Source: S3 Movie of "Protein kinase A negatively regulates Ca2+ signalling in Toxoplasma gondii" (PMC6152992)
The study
The authors put the gene for PKAc1, a catalytic subunit of cAMP-dependent protein kinase A, under a tet-off promoter (PKAc1 cKD line), so that anhydrotetracycline (ATc) lowers the protein. They film live tachyzoites, the motile and invasive form of this parasite, with host cells to test what the kinase does around host cell entry.

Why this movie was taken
It is the PKAc1 cKD line without ATc, so the kinase is still made; it is a control for the ATc-treated line. Host cells are human foreskin fibroblasts. Greyscale transmitted-light view, single panel, no fluorescent marker. The tachyzoite to follow is in the centre of the field. The printed clock is in seconds, about 1.33 s per frame, for about 10 min; it appears to start at -33.25 s (minus sign hard to see) and ends at 566.58 s. What time zero marks is not stated for this movie. Scale bar probably 10 µm (from the matching figure).

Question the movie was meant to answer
How do the tachyzoite and the host cell behave over the filming period, and does either change in movement, position or shape?

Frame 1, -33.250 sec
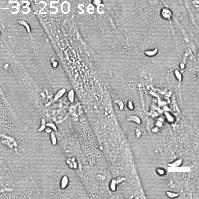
The system is an obligate intracellular parasite meeting its host: Toxoplasma tachyzoites lying among human foreskin fibroblasts. From other work, a tachyzoite glides without changing shape much: micronemes at its apical end release adhesins, and an actin-myosin motor beneath the plasma membrane pulls them rearward. Calcium and cGMP signalling switch this on. To invade, the parasite forms a moving junction with the host membrane and squeezes through it into a parasitophorous vacuole, where it must then stop moving. PKAc1, acting through cAMP, could help set that switch between motile and settled states. Here, without ATc, the kinase is still made, so the behaviour should serve as the baseline.

At this moment many tachyzoites appear to be lying on or between the fibroblasts. Most keep the curved, tapered body held by their cortical microtubules, while the shorter, rounder profiles are probably tilted or end-on. Near the centre, a few sit just beside the edge of a long, spread fibroblast with granular cytoplasm. That cell looks intact, whereas two coarse, irregular masses nearby are probably damaged host cells or remnants of earlier lysis. One still frame cannot show who is gliding, attached or already inside; a constriction along a parasite's body would indicate entry.

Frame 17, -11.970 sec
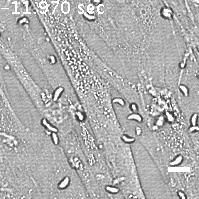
Some tachyzoites are running their gliding motor while neighbours stay put, so the population is mixed. One parasite right of the central fibroblast glides in an arc of roughly 18 µm (if the bar is 10 µm) in about 11 s, reaching that cell's edge. It then slows sharply and swings its body around with little further advance. Another crosses open ground above at about 1.5 µm/s, and a third starts late and slides down along the fibroblast's opposite border. These speeds and the retained crescent shape fit actin-myosin gliding rather than drift, especially since nearby parasites barely shift.

Slowing at the host edge could be attachment and reorientation before entry, or an ordinary pause; no body shows a convincing constriction, so invasion is not demonstrated. With PKAc1 still made, parasites can clearly both move and rest. The fibroblasts keep their spread outlines; their sharper granules probably reflect a focus shift, not a host response.

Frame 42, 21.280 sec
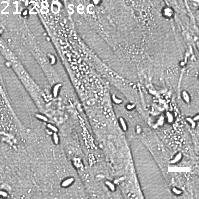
The parasite at the central fibroblast's left border, the one that began gliding late, now very probably invades. It first swings back and forth on the host edge about every 3 to 4 s, then at about -4 s lies across the border with a waist where it meets that border. The waist is about two-thirds as wide as the body on either side and lasts until about 1 s, while the trailing part is drawn in and the leading part swells. Such a constriction is the usual sign of the moving junction (PMC5101828). By about 8 s the body looks a third to a half shorter and rounded, probably because it tilts as it enters. From about 13 to 18 s its leading part turns faint while the rear stays bright, and by 21 s only a low-contrast outline remains among the granules. Time zero falls in the constricted stage, so it probably marks entry. Actin-myosin force probably pulls the parasite through while host membrane becomes the vacuole; neither is labelled here.

Host contact alone does not commit a parasite: the one on the opposite edge keeps pivoting outside, and another glides to the damaged mass. The invaded fibroblast keeps its outline, so entry has not visibly ruptured it.

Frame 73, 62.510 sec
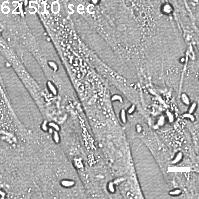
The newly entered parasite now appears to have settled while its extracellular neighbours keep moving. Inside the central fibroblast, its probable outline stays faint and within a few micrometres of where it was at 21 s, with no sign of gliding onward or leaving. That is what a parasite resting in its vacuole should do, probably with motility signalling turned down. PKAc1 could contribute, but this control alone cannot show it.

Outside, the motor is still working in several parasites, yet yields little travel. One beside the fibroblast's opposite edge tips to a compact, end-on profile at about 35 to 40 s and again near 50 s, lying down in between; another near the host's lower end tips upright and swings back. Others pivot or flip their curve. In other studies tachyzoites twirl upright on their posterior end (PMC3906025), so one pole is probably attached here, though full twirls are not resolved.

The fibroblast keeps its border. Its granules rearrange modestly, probably through ordinary organelle traffic, so it still tolerates the parasite without visible rupture.

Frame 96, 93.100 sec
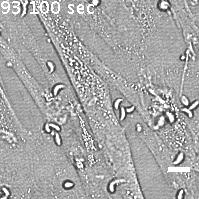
The entered parasite still appears settled while those outside keep spending motor activity on turning. Its faint, elongated outline persists among the central fibroblast's granules, little displaced over another 30 s, so the quiet phase now exceeds a minute after probable entry. That strengthens the reading of a parasite resting in its vacuole, though whether signalling has silenced the motor or the vacuole merely denies it traction cannot be told here.

The three parasites at the fibroblast's opposite edge repeatedly pivot past one another, the lower one tilting and swinging back, yet none enters. Across the host, a parasite by the damaged mass looks nearly straight until about 73 s, then moves a few micrometres and shows a strong crescent by 82 s. It probably rolled about its long axis, revealing a curve its microtubules already hold, although active bending is possible. Another near the field's lower edge swings upright only after about 88 s.

The fibroblast stays spread and intact.

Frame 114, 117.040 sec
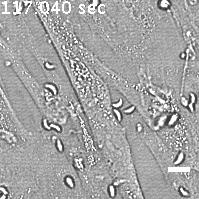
The extracellular parasites keep their motors on but mostly swing about a fixed point, while the entered one gives no sign of leaving. Beside the damaged mass across from the invaded fibroblast, one tachyzoite turns at about 109 s, stands end-on as a compact, ringed profile by 112 s, and lies down at a new angle by 117 s. Another, at the mass on the other side, shortens around 101 to 105 s and comes down with its curve reversed. Lift, rotation and landing in about 10 s suggest actin-myosin force acting around an attached pole, as in known twirling, rather than drift; unattended neighbours hardly shift.

The trio at the fibroblast's edge rearranges, one member coming to lie along the border, but none visibly enters.

Inside the host, the parasite's outline is hard to pick out among the granules in any single moment, but over several seconds it still shows as the same elongated, low-contrast shape. It has shifted only 1 to 2 µm since about 52 s, much as the granules beside it have, so host cytoplasm probably carries it and it is not gliding. The fibroblast remains spread.

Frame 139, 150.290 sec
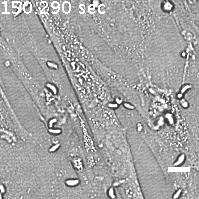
The extracellular tachyzoites still spend their motor force on turning, and no complete entry is seen. In the trio, the two nearest the invaded fibroblast swing from a splayed arrangement to side by side by about 134 s. One then tips into a compact, end-on profile while the other shifts a few micrometres onto the border. It stays brightly refractile and unconstricted, so it probably lies on or against the host. Farther away, one parasite swings through horizontal, past it and back by 150 s. This reversal suggests flexible tethering at one pole, with actin-myosin force not converted into sustained glides.

By the thin cell process beyond the damaged mass, clustered parasites regroup after about 134 s, one crossing its rounded neighbour. That neighbour stays put at the edge of the granular cell and shortens from an oval to a compact, bright profile by about 146 s, which could be tilting against this host.

The entered parasite's faint, elongated outline can still be made out among the granules over several seconds, within about 2 µm of its place at 52 s. Rest inside the host thus extends past two minutes after entry. The host remains spread, without visible rupture.

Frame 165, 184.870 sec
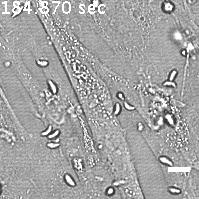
A second tachyzoite now very probably invades, this time at the granular cell beside the thin process. From about 157 to 165 s a notch divides its compact body into a small lobe facing the host granules and a larger bright rear. The leading part then becomes faint and reaches farther toward the granules, while the refractile rear shrinks almost in place. By 185 s the whole parasite is a low-contrast, tapered outline about 7 µm long. A sharp step between a faint front and a bright rear, moving backward along the body, fits a parasite half in and half out, with the junction as the boundary; a focus change would dim both ends and the neighbours too. Front-first passage over roughly 20 to 25 s repeats the first entry. The mass beside it therefore includes or overlies a living host cell.

Its two companions stay outside and shift together by about 6 µm, so parasites meeting the same host region need not enter together. Elsewhere, others tip upright, pivot and land; the one near the granular cell's lower end swings about and advances several micrometres. The central trio opens out without entering. The first host remains spread, with no parasite visibly emerging.

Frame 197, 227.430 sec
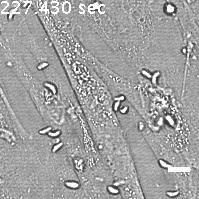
Two extracellular tachyzoites by the granular cell are now moving as a coupled unit: one keeps an end against its neighbour's side while the pair turns together and travels about 8 µm toward the central fibroblast, fastest after about 213 s. Probably they adhere through surface adhesins and at least one motor drags or levers the other. Medium flow could contribute, since an out-of-focus body floats past the same way, but nearby attached parasites are not carried along.

At the fibroblast's edge, the compact member of the trio lies down by about 200 s, then swings across its neighbour's end, while the third shortens and turns. All stay refractile outside the host, so prolonged contact with it, and with each other, still yields no entry. Several others keep pivoting in place, including one on the opposite mass that tips nearly end-on and lands again as a crescent.

At the second entry site, the low-contrast outline swings by about 206 s to lie along the band of granules, then stays there. No bright body returns, so this parasite has probably entered and come to rest. Both invaded hosts show no visible rupture or parasite exit.

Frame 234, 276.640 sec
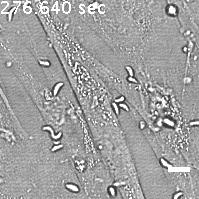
The coupled pair by the granular cell keeps travelling, which strengthens the idea that the two tachyzoites adhere and that at least one motor drags both. They cover about another 8 µm toward the central fibroblast, mostly before about 260 s, and their side-on contact becomes end-to-end as they turn. This is far slower than the 1.5 µm/s glide seen earlier, perhaps because the motors pull in conflicting directions or only one has traction on the substrate.

The trio at the fibroblast's edge stays there but reshuffles. One tips nearly end-on by 243 s, lies down beside its neighbour by 251 s, and the two draw parallel before splaying again. All remain refractile and outside. Beside the opposite mass, a crescent straightens in profile, shifts a few micrometres and shows reversed curvature, probably by rolling. Another tachyzoite enters the field beside the granular cell by 277 s, probably gliding.

No refractile parasite emerges from either probable entry site, and both hosts remain without visible rupture.

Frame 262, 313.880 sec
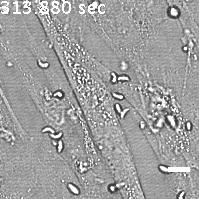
The coupled tachyzoites reach the central fibroblast's edge still attached to each other, moving about 6 µm while switching between T-shaped and end-to-end contact. One tips end-on at 295 s and again at 307 s, then lies across its partner's end, so the contact is probably a flexible adhesion that motor activity turns. A defocused body, probably floating above the cells, drifts the same way at about 0.8 µm/s. Flow may therefore help push a weakly attached pair, which makes my motor-drag explanation less secure, although attached neighbours resist it.

The trio loosens: one member separates and lies at the border by 301 s, while the other two align and then splay by 313 s. The newcomer beside the granular cell stops travelling, swings upright by 295 s and ends compact. This resembles arrest and reorientation at a host, but its refractile outline argues against entry so far. By the opposite mass, a crescent likewise tips end-on.

Neither infected host visibly ruptures or releases a parasite.

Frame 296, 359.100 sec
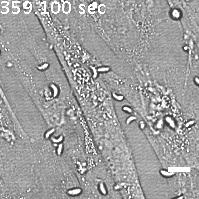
The coupled tachyzoites now climb onto the invaded central fibroblast while still attached, covering about 9 µm in 45 s. They pass from T-shaped to end-to-end contact and back, and one tips end-on around 336 s. Both remain refractile above the host granules, so they probably lie on its surface rather than inside. The defocused body drifts the same way about twice as far, keeping flow a possible helper.

Two former trio members do the opposite: they turn end-to-end by 328 s, move several micrometres off the fibroblast's border and splay again. Flow alone would not produce these opposing paths, so parasite motors probably drive much of this movement. Prolonged contact with the host is thus reversible.

At the fibroblast's lower end, another lies down by 321 s, tips upright and settles about 5 µm away. The newcomer at the granular cell also lies down, weakening the suggestion that its upright pose preceded entry.

No parasite visibly exits either probable entry site, and neither host ruptures.

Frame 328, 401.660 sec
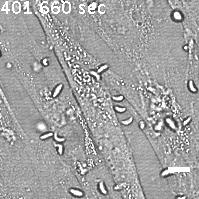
The coupled tachyzoites stop advancing and hold a spot on the central fibroblast, still attached and hinging between T-shaped and more end-to-end contact. Meanwhile a defocused body, probably floating, crosses the field in their former direction of travel at about 2.5 to 3 µm/s. Medium flow therefore continues while the pair resists it, probably through surface adhesins gripping the host.

The two former trio members that had left the border return a few micrometres to it, each tipping upright on the way: the nearer stands end-on at about 365 to 373 s and lies down by 380 s, the other is end-on at 387 s and down by 395 s. This probably reflects motor force around an attached pole, although the return is roughly downstream. They finish beside the third, all refractile and outside. Across the host, another parasite tips up by about 373 s and remains compact, without entering.

No parasite emerges from either probable entry site, and both hosts remain without visible rupture.

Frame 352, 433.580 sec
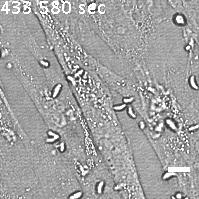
The coupled tachyzoites resume travel, so their halt on the central fibroblast was a pause, not commitment to entry. Still touching, they cross about 10 µm of the host's granular region at a fairly steady 0.3 µm/s, and the leading one reaches the opposite border by 433 s. The granules partly mask the leader from about 412 s, but its bright edge shows again afterward, so it probably crossed over the surface. Defocused bodies drift the same way at different speeds, so flow may help; adhesins releasing and re-gripping could set the slow pace.

The trio goes the other way: one member stands end-on at 412 s, lies down by 417 s about 5 µm farther off the host, and the three end up radiating from a common contact. Upstream displacement favours motor force. Beyond the host, two parasites hinge from end-to-end into a V, and the one upright since about 373 s lies down, so that pose did not lead to entry.

No parasite emerges from either probable entry site, and neither host visibly ruptures.

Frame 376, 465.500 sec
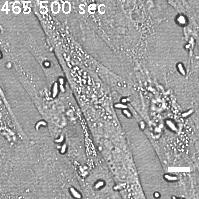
The coupled tachyzoites leave the invaded fibroblast together, so crossing this host ended in departure rather than entry. Both bodies come clear of the granules with bright, unconstricted outlines, confirming that they travelled over the surface. They pass the border by about 449 s and meet a parasite lying just beyond it. Further travel is then small: they mostly hinge, ending side by side with it by 465 s. The resident probably acts as an obstacle or a new adhesive contact, because it barely moves.

Contact between other parasites breaks. The V-shaped pair opens by 438 s, one member standing end-on while the other pulls away about 8 µm and shows a strong crescent. The end-on one lies down by about 455 s beside a third. Parasite-to-parasite adhesion is thus reversible, as attachment to hosts is.

The trio keeps pivoting outside the host, and a parasite at the far side swings and advances about 8 µm after 444 s. No parasite emerges from either probable entry site, and both hosts stay without visible rupture.

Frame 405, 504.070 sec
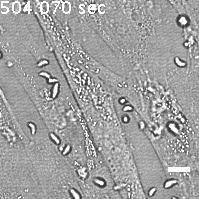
At the granular cell, a parasite crawling over the host now lies beside the one that entered it earlier, and the two look quite different. The visitor tips end-on by 472 s, lies down by about 479 s, then pivots and shifts 2 to 3 µm over the granules. Its body stays refractile and full-length to about 503 s; at 504 s overlying or underlying granules break up its outline, which is masking rather than entry. The entered parasite alongside is only a pale, low-contrast oval along the granule band and keeps its place, as expected for one resting in a vacuole.

The coupled tachyzoites pivot around the resident beyond the central fibroblast. They swing about 6 µm from beside it into a jointed chain at its end, mostly by 479 s, while the resident barely moves, probably acting as an adhesive anchor. A nearby end-on parasite lies down toward the chain by 479 s, then swings away.

In the trio, two members end upright and the third lies between them, so these postures keep cycling without visible entry. No parasite visibly exits the earlier entry sites, and their hosts show no rupture.

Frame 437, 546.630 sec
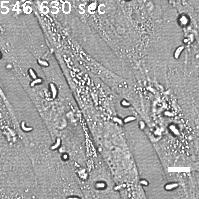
The coupled tachyzoites break free of the resident parasite but not of each other, so their mutual contact is probably the stronger bond. Still hinged, they move about 6 to 7 µm farther from the central fibroblast, mostly after about 518 s, leaving the resident nearly in place. Motor pull probably contributes, though this is also downstream.

In the trio, the two upright members lie down. Two become joined end to end by about 525 s, and one then swings onto the fibroblast's border by 540 s, staying refractile and unconstricted. This is renewed contact, not entry.

At the granular cell, the visiting parasite goes on crossing the surface: partly masked by granules, it moves about 6 µm farther inward, stands end-on with a complete dark rim at about 544 s, and lies down again by 546 s. A rim this sharp, after 40 s over the host, shows it is still outside. The entered parasite beside its path stays pale and in place.

Others reverse their curve or tip upright, and one reaches the host's lower border. No parasite visibly emerges from the two earlier entry sites, and their hosts show no rupture.

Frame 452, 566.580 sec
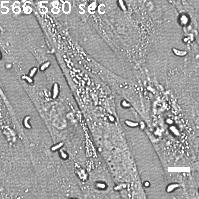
The trio breaks up as its host-side member moves onto the invaded fibroblast. Still joined to its neighbour at 553 s, it separates by about 555 s, then shifts about 2 µm inward and is a compact, bright profile among the granules at the end. This could be early entry, but such tipping has often reversed here, so entry is unproven when filming stops. Its former partner swings the other way and comes to touch a small stationary body, while the third member lies apart.

At the granular cell, the visiting parasite swings round to point at its neighbour by 553 s and stands end-on against it by about 565 s, still sharply rimmed and so still outside. The travelling pair hinges but stays attached, while a crescent near the thin process makes roughly a quarter turn almost in place, fitting motor force around a tether.

Some nine minutes after the first entry, no refractile parasite visibly leaves either site, and neither host ruptures. The second entered parasite's pale outline still lies along the granules where it settled. With PKAc1 made, this baseline fits settling after entry and continued movement outside, although granules have long hidden the first parasite's outline.

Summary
Toxoplasma tachyzoites glide by pulling secreted adhesins rearward with an actin-myosin motor, and known invasion uses the same motor to drive the parasite through a moving junction into a vacuole. With PKAc1 still made, the parasites here did both kinds of thing. From about -33 to -12 s a few glided at up to about 1.5 µm/s while neighbours stayed put. At about -4 s one at the central fibroblast's border lay across it with a waist at the crossing point, and by 21 s it was a faint outline inside, so it very probably entered. A second did the same at the granular cell between about 157 and 185 s, its front turning faint while its rear was still bright. Both then stayed almost in place, the first as far as it could be followed (about 200 s), the second to the end.

Outside, parasites pivoted, tipped upright and landed throughout, which probably reflects motor force around an attached pole. A coupled pair travelled across the infected fibroblast, mainly from 213 to 465 s, and left without entering. The infected hosts stayed spread, and neither visibly ruptured.

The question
The movie answers this well for the host and fairly well for the parasite. The central tachyzoite changes position and shape during entry (-4 to 21 s), including a body constriction, the usual sign of the junction (PMC5101828). It then shifts only about 2 µm up to about 200 s, much as nearby granules do. After that granules hide its outline, and continued rest there rests on no refractile parasite appearing to leave by 566 s. The second entered parasite supports the same reading: its pale outline turns to lie along the granules by about 206 s and stays there.

From -33 to 566 s the host fibroblast keeps its long, spread border, moving by no more than a few micrometres, and only its granules rearrange. Extracellular parasites keep moving to the end. Whether PKAc1 causes the settling needs the ATc-treated line.

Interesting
First, two tachyzoites stayed attached, hinging, for more than five minutes, crossing a host on the way and still joined when filming stopped. Surface adhesins may bind parasite to parasite, with one motor dragging both. The attachment is fairly certain, but the motor's role is not, because floating bodies drifted the same way. Repeating this in still medium, with an actin inhibitor such as cytochalasin D on resistant host cells, would separate motor from flow.

Second, upright tipping at a host usually reversed, as at 295 to 359 s, so posture seems a poor sign of commitment to invasion. A waist, or a faint front with a bright rear, was the better sign: both parasites that showed it went in, and one that merely crossed granules at 485 to 566 s kept a sharp rim. I am moderately sure, since depth is not seen. A fluorescent junction marker such as RON2, filmed in three dimensions, would show which tips lead to entry.

Third, neighbours with prolonged contact with the same host did not visibly enter, at least until one ambiguous case at 566 s. Parasite readiness may limit entry more than host contact does. This is speculative; imaging calcium alongside entry could test it.

